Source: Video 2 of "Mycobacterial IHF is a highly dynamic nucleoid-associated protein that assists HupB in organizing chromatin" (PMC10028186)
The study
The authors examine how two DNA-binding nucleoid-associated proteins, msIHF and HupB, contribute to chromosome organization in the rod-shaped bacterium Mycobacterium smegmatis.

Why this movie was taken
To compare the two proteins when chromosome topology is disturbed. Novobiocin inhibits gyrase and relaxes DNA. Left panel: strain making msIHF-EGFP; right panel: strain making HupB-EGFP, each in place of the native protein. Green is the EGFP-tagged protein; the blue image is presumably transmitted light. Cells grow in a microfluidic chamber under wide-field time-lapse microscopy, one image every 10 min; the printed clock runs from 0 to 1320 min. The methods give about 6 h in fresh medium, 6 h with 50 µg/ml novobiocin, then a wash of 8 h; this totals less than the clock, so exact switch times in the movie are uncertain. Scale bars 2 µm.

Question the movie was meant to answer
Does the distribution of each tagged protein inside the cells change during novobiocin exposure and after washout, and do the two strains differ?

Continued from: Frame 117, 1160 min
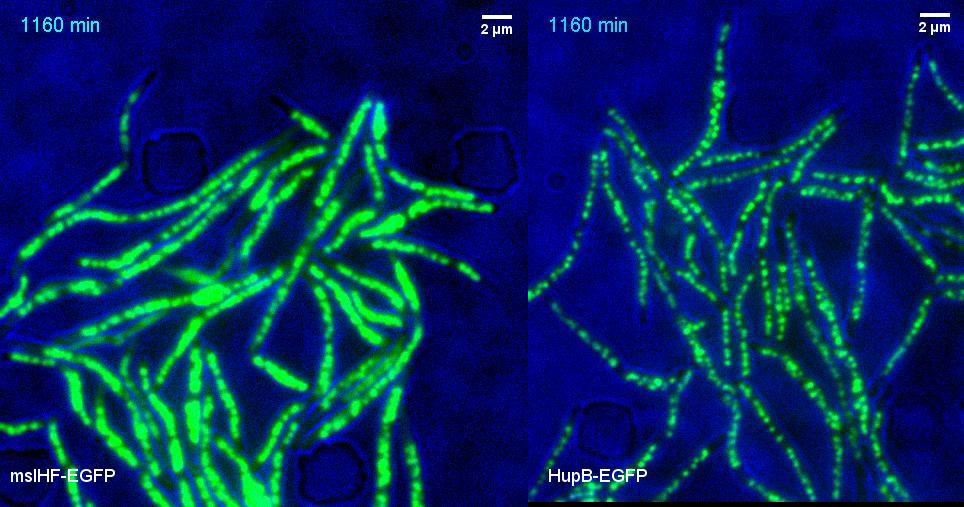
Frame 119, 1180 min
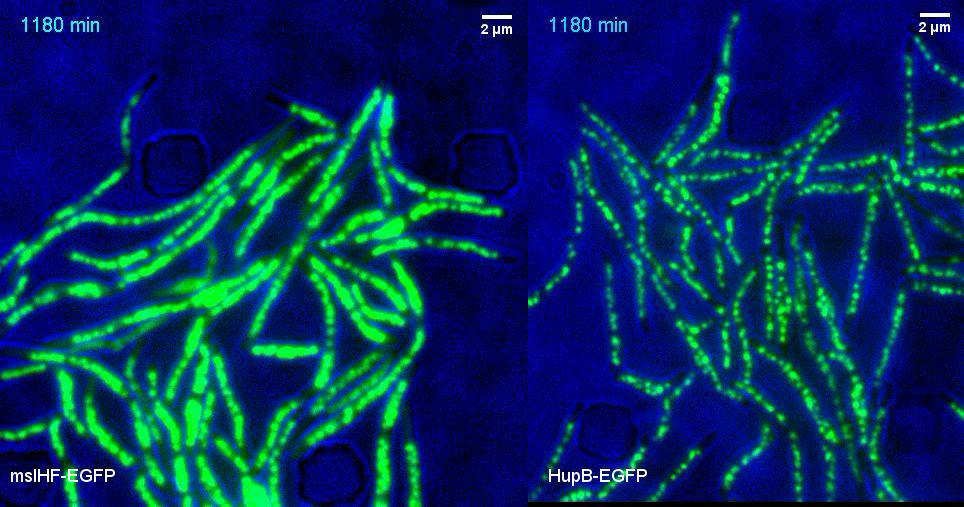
Both strains continue to separate daughters, with HupB cells still snapping abruptly while an opened msIHF joint keeps folding. The long diagonal HupB rod at the group's lower outer edge swings nearly upright by 1170 min and then holds, making a sharp corner with the next cell. That one-interval jump fits outer-wall fracture. By 1180 min another HupB rod, tipped by a dark cap, also diverges from the uppermost cell, though it may have been hidden by overlap.

The short, dense msIHF cell instead turns in steps, from about a right angle with its partner to a clearly acute one, so the sisters are still folding toward each other. Slow turning suggests growth or pushing about a remaining wall connection. Lumps now show at its hinge end, possibly early msIHF domain recovery, but its middle stays dense.

Most HupB rods remain finely beaded, but one cell deep in the lower bundle now looks wider, with coarse, closely packed clumps, so dense labelling is not unique to msIHF, though overlapping cells could contribute. The swollen msIHF cell shows no clear recovery.

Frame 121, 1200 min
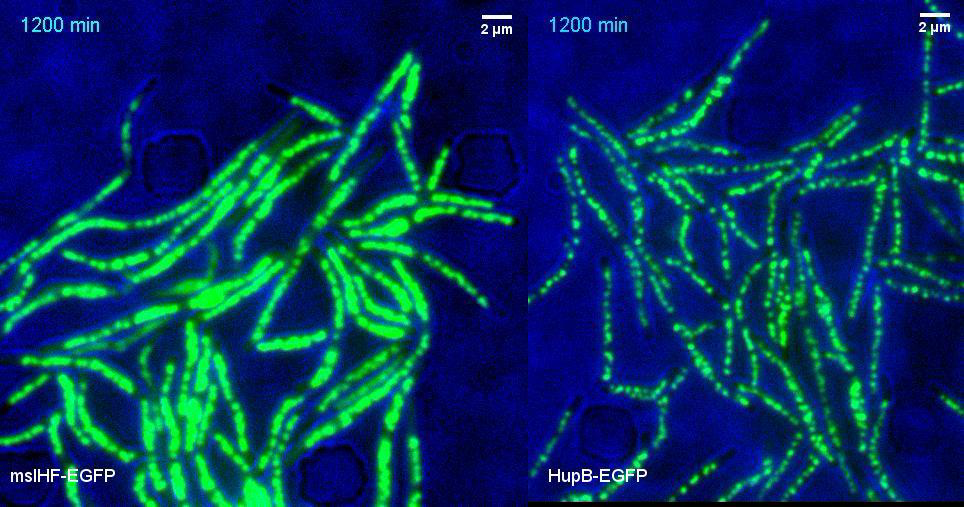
Both strains are still parting daughters, and one msIHF separation now frees a constrained part of the cluster. A short, beaded rod that bridged the outer arm of the upper inverted V to the joint of the outward-pointing pair loses its upper contact by 1190 min. It flips upright about its lower end, then tilts only slightly further by 1200 min. That fits outer-wall fracture at one pole while the other stays attached.

The inverted V shifts outward over the same time, and its long arm slides along the central lineage, a few micrometres in 20 min. That is probably release of stored growth pressure plus pushing, since tip growth alone would be slower. A thin msIHF rod nearby instead bends over two steps beyond a dark gap, so hinging or crowding could explain it.

The short, dense cell looks lumpier as it folds toward its partner, modest support for msIHF domain recovery; the swollen cell is unchanged. HupB cells mostly turn gradually and stay finely beaded, apart from the wider, coarsely clumped cell in the lower bundle.

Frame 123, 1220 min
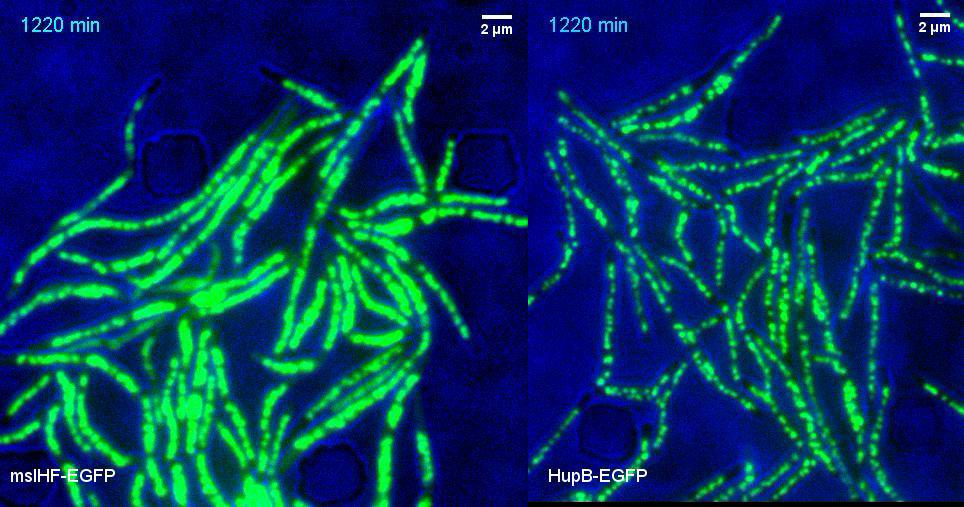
Both strains continue separating daughters, and in msIHF one parting now lets neighbouring cells repack. The beaded rod ending beside the short, dense cell loses alignment with the stubby cell beyond its dark gap by 1210 min. The stubby cell then turns almost crosswise and stands apart by 1220 min, consistent with outer-wall fracture. Over the first interval the dense cell folds from an acute angle to almost parallel with its partner, then barely moves. Shifting neighbours probably pushed it shut, so the stepwise turning I described earlier did not continue.

A bent msIHF neighbour also develops a sharp, dark-gapped corner, suggesting another division. The dense cell remains thick and only partly lumpy, so its recovery is still incomplete, and the swollen cell is unchanged.

Most HupB cells stay finely beaded while one upright rod at the outer edge leans over by 1220 min, and others draw into parallel rows, probably as they grow in a crowded group. The coarsely clumped HupB cell is about one and a half times as wide as its thin neighbours, so a minority of HupB cells also keep an abnormal pattern.

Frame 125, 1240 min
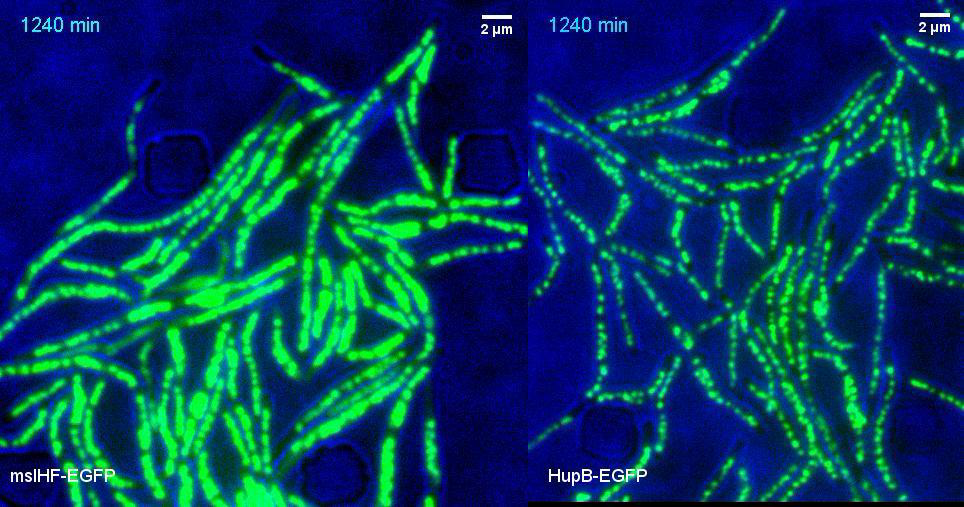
Both strains keep parting daughters after washout, and one msIHF separation is especially abrupt. The beaded rod that trailed outward and away from the dense bundle at 1220 min lies almost crosswise beside the outward-pointing pair by 1230 min, then holds. That single jump fits outer-wall fracture, with one end still tethered near the hub.

The stubby msIHF cell instead turns in two steps to nearly upright, its dark lower end closing on the tip of a neighbouring curved rod. It may thus still be hinged to that rod, so I was too quick to say it stood apart as a freed daughter of the beaded one. The dense cell now shows dim breaks between thick segments, a little more evidence that msIHF domains are re-forming. The swollen cell is unchanged.

In HupB, a long diagonal line loses alignment at a joint by 1240 min, and rods in the upper outer group splay, probably by hinging plus crowding. HupB beads stay fine and regular in these moving rods, so hinging does not visibly disturb their chromosomes. The wide, coarsely clumped HupB cell persists, and a second bright, broad mass now stands out near it.

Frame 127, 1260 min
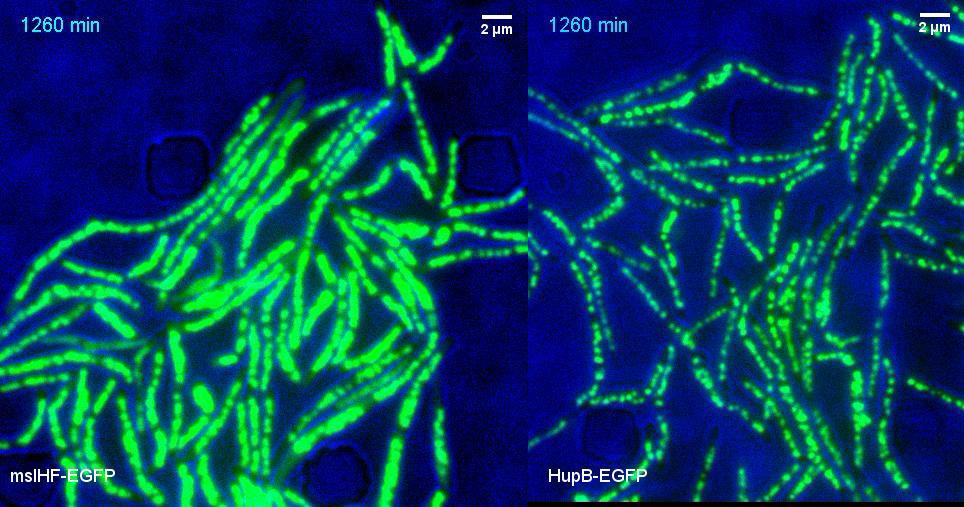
Both strains are still parting daughters, and HupB cells now show clear two-sided hinges. The outer HupB cell that trailed along a diagonal arm swings to almost crosswise by 1250 min, then leans further over by 1260 min. Fracture probably gave the first jump, and growth or crowding the second. The neighbouring curved bundle breaks at its joint only after 1250 min, its outer rods standing nearly upright, with beads still fine and regular.

In msIHF, the upper inverted V comes off the line of the central lineage by 1250 min while a short cell flips outward from its other arm; the group then tilts back. An outward rod near the hub kinks into an inverted V by 1260 min. Lower down, a chain breaks up around short, dense cells, one turning crosswise in two steps beside an oval one. These stubby, smooth cells may be unequal products of division during disturbed chromosome segregation. Many thinner rods are beaded, but the swollen cell and dim spindle stay unrecovered.

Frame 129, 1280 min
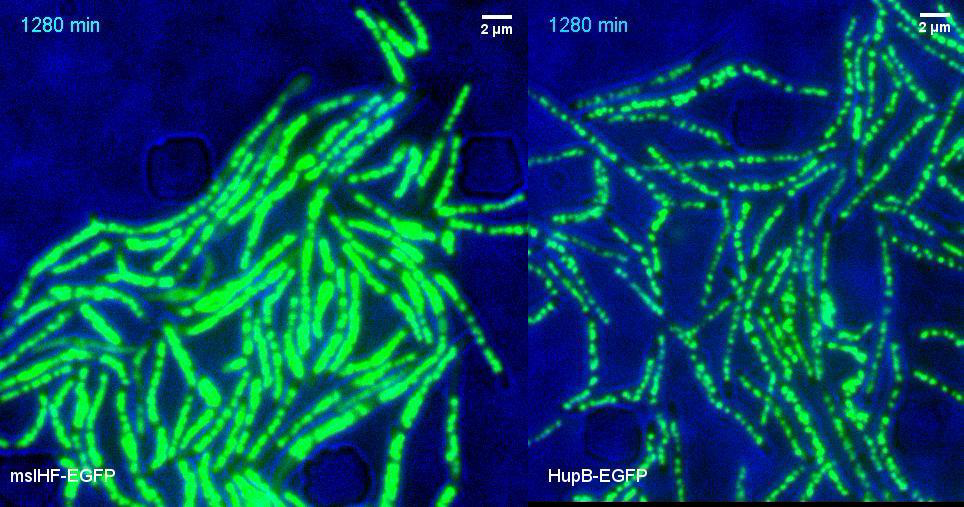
Both strains keep parting daughters after washout, and in msIHF one lineage finally loses its bridge. The beaded rod linking the upper group to the outward-pointing cells turns nearly upright by 1270 min. By 1280 min its upper end is free and it leans the opposite way, consistent with a broken polar connection, while the upper group settles against the bundle tip. The lowest outward rod also seems to swing steeply away only after 1270 min, probably by outer-wall fracture or sudden release.

The inverted V near the hub instead closes in two steps, its outer arm folding under, which fits pushing or growth about a remaining wall hinge.

Lower down, the oval msIHF cell now lies end to end with a dense rod, so it may be that rod's wide end or its sister, and my suggestion of a separate unequal product is weaker. The dim curved cell shows no recovery.

HupB's outer cells form a new sharp corner by 1280 min, although cells entering there obscure lineage. Their beads stay fine and regular. The wide, coarsely clumped HupB cell breaks by 1270 min into short, thick segments set at sharp angles, so cells with abnormal chromosomes can apparently also separate daughters.

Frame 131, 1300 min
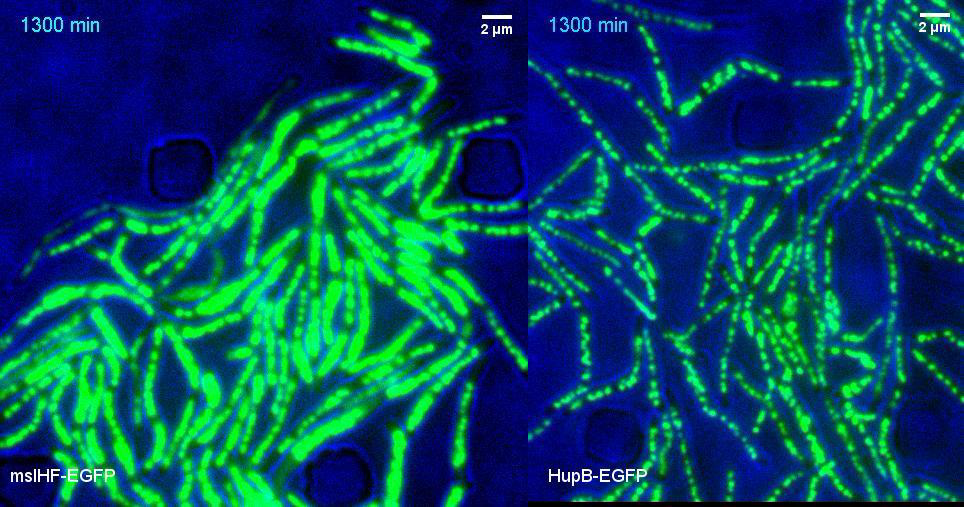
Both strains are still parting daughters late in washout, and the freed msIHF lineage beside the hub now separates again. Its outer beaded segment keeps a steep tilt through 1290 min, then lies nearly crosswise by 1300 min, with its inner end close to neighbouring cells. That single jump at a dark gap fits outer-wall fracture. The broken bridge I described as one rod was thus probably at least two cells end to end.

The upper msIHF group also swings crosswise after 1290 min, forming a sharp corner above the bundle. The inverted V is squeezed against its neighbours, as growth and crowding would produce. Fine msIHF beads persist in many thin rods, but dense stubby cells, the swollen cell and a nearly unlabelled tip beside the bundle show that chromosome recovery remains uneven.

In HupB, the upper outer bundle opens by 1290 min, and one rod steepens into a V by 1300 min, probably through hinging followed by growth or pushing. Its beads remain fine and regular.

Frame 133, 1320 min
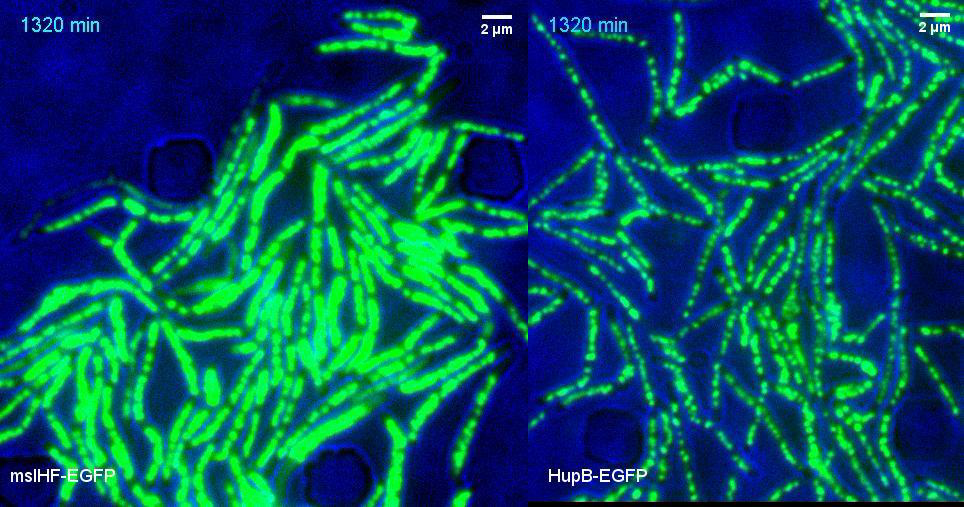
Both strains are still parting daughters about 10 h after the drug label disappeared, but organization has not returned to normal in every cell. In HupB, the steep rod of the upper V swings past vertical by 1310 min, narrowing its angle with its partner, then holds. A nearby chain stays almost straight at its dark gap through 1310 min and bends there by 1320 min. These single-interval jumps fit outer-wall fracture, although neighbours could have pushed. HupB beads stay fine and regular in most rods, but the few broad, coarsely clumped cells remain.

The msIHF cells mostly repack: the outermost upper group holds its corner, while a beaded rod near the outward-pointing pair tips over in steps, probably by growth or crowding about a hinge. Beaded thin rods still lie beside thick, nearly smooth cells. msIHF signal is saturated over much more of its cell area than HupB's, so part of that smoothness is probably optical.

Overall, msIHF organization appears more sensitive to gyrase inhibition: it lost fine beading and recovered unevenly, whereas HupB's beads coarsened but persisted and returned in most surviving rods. This remains a comparison of two fields, from which many cells were lost, so uneven recovery could also reflect strain differences or selection.

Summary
In both strains, gyrase activity appears to keep chromosome expansion in step with cell growth. msIHF and HupB bind DNA and mark it as rows of beads, probably locally compacted regions. From 0 to 340 min the cells grow, divide and V-snap with these rows intact.

The novobiocin label appears at 350 min. msIHF's fine beads largely merge between 360 and 370 min and the signal is nearly smooth by 380 min, too fast for new synthesis to explain, while HupB stays clustered but coarser. By 530 to 690 min, cells in both strains have outgrown their chromosomes, leaving long DNA-poor ends. Slowed or stalled replication is the likely cause, perhaps with some nucleoid compaction.

The label is gone by 720 min. HupB rows lengthen by about 780 min and nearly fill several rods by 860 min, with little change in total HupB signal, so existing HupB is spread thinner. msIHF beads return mainly from 800 to 1020 min, unevenly. Both groups then grow and separate many daughters to 1320 min, though some cells stay thick: many in msIHF, a few in HupB.

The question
The movie answers this partly. Both distributions change under drug, and the strains differ. msIHF loses fine beading between 360 and 380 min, and some cells regain only lumps, as at 690 min. HupB keeps discrete clumps, as in earlier work (PMC6761567), but at 690 min they are coarser and span less of each cell, and outlying cells hold only a few large ones. After washout, most HupB rods recover earlier (860 and 1120 min), though dimmer than before drug at 860 and 1020 min, and a few broad cells keep coarse clumps (1170 to 1320 min). msIHF recovers in many thin rods but not all cells.

The movie does not show whether msIHF leaves DNA or the DNA itself loosens. It has one field per strain, no untreated control and no independent DNA label. The HupB cells with the largest clumps left the field by about 790 min, so HupB's apparent uniformity may partly be selection. Cell overlap, focus, strain differences and late saturation of the msIHF signal also limit the comparison.

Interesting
1. Some msIHF cells regain lumps under drug, from about 470 min. They may partly restore supercoiling: in M. smegmatis, novobiocin is known to raise gyrase and lower topoisomerase I (PMC4770202). Rearranged nucleoids could look the same. I am moderately sure of the lumps and unsure of the cause. Tracking single cells with a gyrase reporter and psoralen-based supercoiling measurements would test this.

2. Cells keep elongating without matching chromosome expansion, then refill their ends after washout. At lower novobiocin doses, earlier work saw HupB clusters move apart instead (PMC6761567), so dose may matter. In the packed bundle, HupB rows gain about half their length from 710 to 860 min at nearly constant total signal, which fits unfolding nucleoids or replication outpacing HupB supply. I am fairly sure of the mismatch, less so of its cause. A DNA stain, labelled replisomes and fluorescent D-amino acids would separate replication arrest from compaction.

3. After washout, msIHF cells vary widely: dense cells sit beside dimmer, beaded partners (1030 and 1140 min), and one curved cell, bright under drug, fades between 710 and 750 min and never clearly recovers. Disturbed segregation could give daughters unequal DNA or viability. I am only modestly sure, because overlap obscures lineages, and broad, bright masses also appear in a companion movie without a drug label. Sparse cells with labelled origins, a DNA dye and a viability stain would test it, with untagged and untreated controls.

